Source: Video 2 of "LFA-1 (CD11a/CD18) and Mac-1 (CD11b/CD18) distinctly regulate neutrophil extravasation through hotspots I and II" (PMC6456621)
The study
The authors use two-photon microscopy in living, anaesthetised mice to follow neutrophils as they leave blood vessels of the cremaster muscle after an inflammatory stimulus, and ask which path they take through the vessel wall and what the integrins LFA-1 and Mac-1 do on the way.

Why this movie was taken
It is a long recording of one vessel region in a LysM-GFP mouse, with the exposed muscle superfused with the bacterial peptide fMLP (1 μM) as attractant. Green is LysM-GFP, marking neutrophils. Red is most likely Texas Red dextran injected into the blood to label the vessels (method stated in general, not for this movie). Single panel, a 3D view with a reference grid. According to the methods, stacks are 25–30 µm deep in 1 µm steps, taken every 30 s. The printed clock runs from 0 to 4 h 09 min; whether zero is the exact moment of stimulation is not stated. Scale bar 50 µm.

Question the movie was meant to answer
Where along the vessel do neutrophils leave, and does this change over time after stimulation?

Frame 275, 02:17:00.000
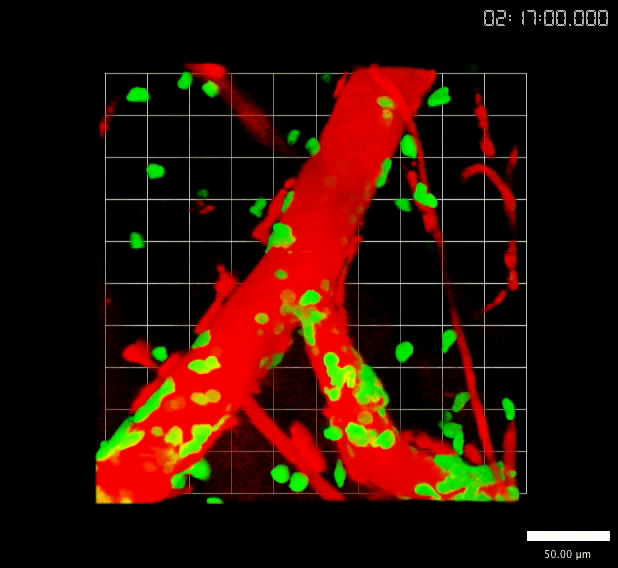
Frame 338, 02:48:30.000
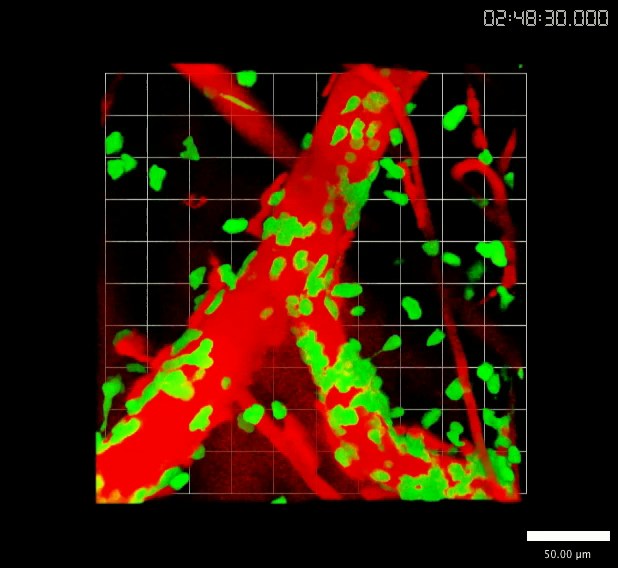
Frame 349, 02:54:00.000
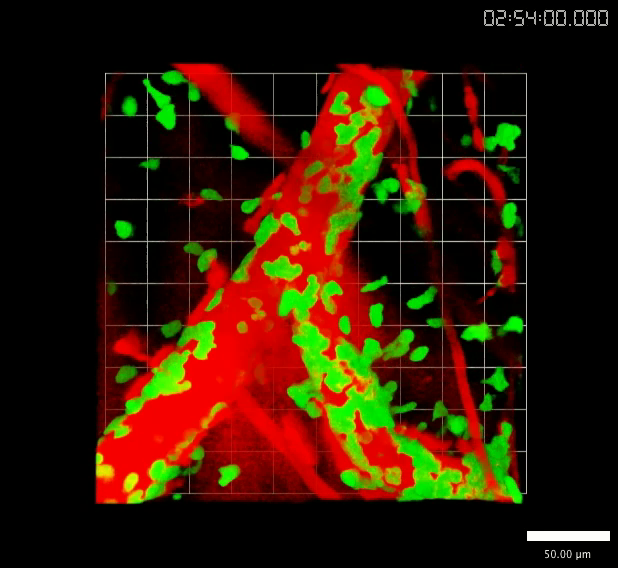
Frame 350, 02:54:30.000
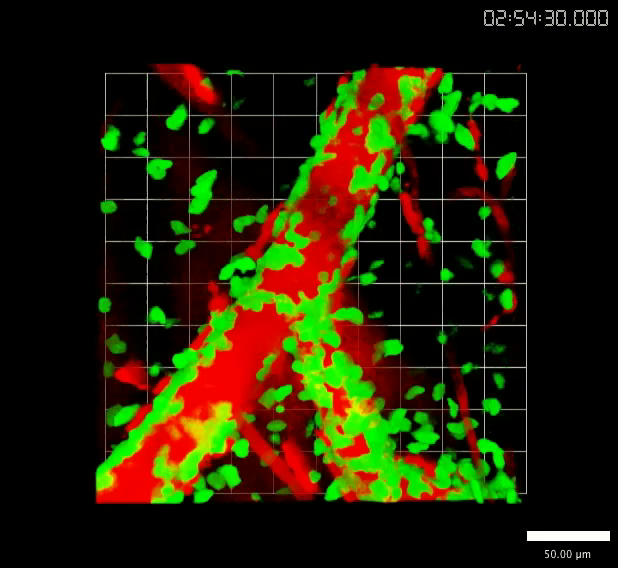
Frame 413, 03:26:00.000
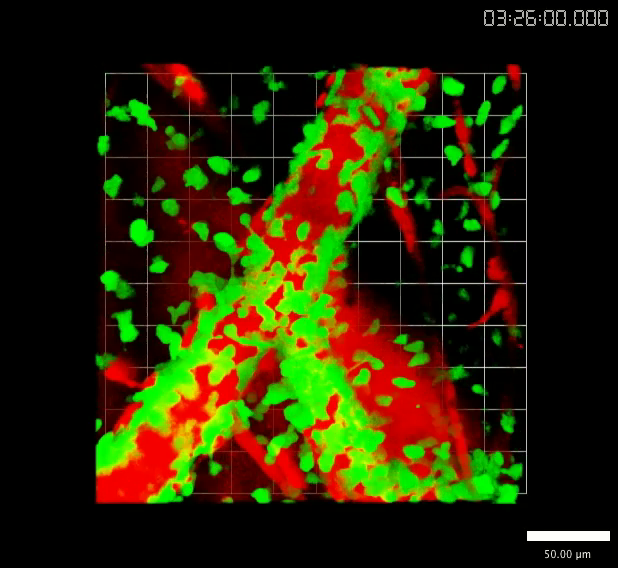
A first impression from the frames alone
Plasma leaks through the trunk wall before neutrophils pour out there. Seen: at 2:57:30 (frame 356) a distinct dextran haze lies outside this wall and runs into the muscle, when no group of neutrophils is yet projecting from it. By 3:04:30 it is fainter, and neutrophils project past the perivascular body from about 3:04 and form a spreading group by 3:11. My notes recorded leakage here only at 3:12:30, so this is earlier. Inference: this stretch of wall may become permeable first and then be used as an exit, rather than exit causing the leak. Known: endothelial contraction or mast-cell mediators can open junctions without any leukocyte crossing.

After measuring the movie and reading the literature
Leak spurts recur; leak-first order not shown
Dye-filled plasma spurts repeatedly from one stretch of an inflamed vessel wall, but white blood cells were already at that wall minutes before the first spurt, and the same laboratory had already published local, recurrent leakage in this preparation.

The leak-first order fails where it can be checked, and the decisive test, finding where each neutrophil crosses in depth, cannot be run on a rendered movie. So the claim here is narrow: one vessel, one trunk site, one onset.

Plasma does escape. Dextran spreads from the wall beside the dextran-positive perivascular body. Just outside the wall, red rises from 38 at frame 350 to 92 at 353 and 137 at 356, falls to 64, reaches 189 at 364 and jumps to 163 at 386. I inspected five such pulses. The reset does not explain them: the strip is equally dim on both sides of it, the lumen is steady, and two control patches never jump.

Neutrophils were there first. A cell lies on the outer wall from about frame 336, others sit between wall and perivascular body at 341-342, and one projects at 345-349. Near-wall green doubles between 332 and 341, and was present before seven of seven tabulated pulses.

Some measurements point the other way. Very faint red outside this wall creeps up from about frame 285, before that crowd; it may come from here or from leaks elsewhere. Green was higher four frames after four of seven pulses, including the two in dispute, and lower after three. Bright haze hides cells in this rendering, which could produce such rises. Over 150 frames there is no significant lead or lag. The test recovers an injected response of 0.5 SD but misses 0.3, so weak coupling remains possible.

The branch's outer wall leaks too, starting at 2:24; three pulses there were inspected. At the first, a neutrophil tip is already at the wall. Jumps at two further sites were only counted, and some are vessel shifts. Of four other usable movies, three have small uninspected red jumps and one has none.

Fig. 1 and the supplementary text of the source paper use dextran only to draw vessels; I found no mention of leakage. The same laboratory had already reported local, transient, repeated leakage at a consistent point in this preparation, and suggested that it follows infiltration. Loose coupling between leakage and crossing is also established.

The haze is genuine, the leak-first reading is not supported, and the phenomenon is known. The trigger of each pulse, including photodamage, is untested.

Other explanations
Probabilities of 1 and 3 are alternatives to the main reading; 2 and 4 are possible mechanisms within it.
1) Leak first, then exit (first reader): about 15%. For: green higher 4 frames after 4 of 7 pulses, cells at 357-360 and 365-367 after pulses at 356 and 363-364, faint early red from frame 285. Against: cells at the wall before the first distinct pulse, 3 of 7 pulses followed by less green, no significant lag, cells hidden by bright haze.
2) Each crossing neutrophil causes its own pulse: about 20%. For: tip and pulse together at 289-290 (1 event). Against: no significant zero-lag or earlier peak, many exits with little haze in Video 7.
3) Reset, focus or display artefact for the trunk haze: about 5%. Against: continuity across the reset, steady lumen, quiet controls, directional plume. Vessel shifts do account for some detector hits elsewhere.
4) Photodamage or surgical trauma as contributor: about 15%; not testable here.

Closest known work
Nearest, opened: PMC5976979, Yonsei group. Same: LysM-GFP cremaster, 1 uM fMLP, Texas Red dextran, two-photon, >3 h; leakage local, transient and repeated at a consistent point (two events at one site), with neutrophil recruitment near the leaking wall. They suggest abluminal neutrophils induce leakage after a delay, the opposite order to the first reader. Left as new: only more pulses, and a second site starting at a different time; not a new phenomenon. 
Opened in passages: PMC12579809, review stating transmigration and leakage are uncoupled in space and time; PMC4737874, extravasation and dextran leakage not correlated in individual wild-type mice, coupled when RhoA is inhibited. 
Abstracts only, not opened: PMC9827561, hotspots limit leakage; PMC7190919, leakage promotes neutrophil reverse migration.

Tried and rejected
Division by luminal dextran: lumen steady and near display ceiling, so uninformative. First jump detector over the whole movie: swamped by vessel motion; masked version still catches shifts, so its counts are upper limits. 'Upstream' strip: contains a crossing vessel before frame 350, used only after it. Cell-by-cell tracking and z-resolved crossing: not done, cells merge and stacks are unavailable.

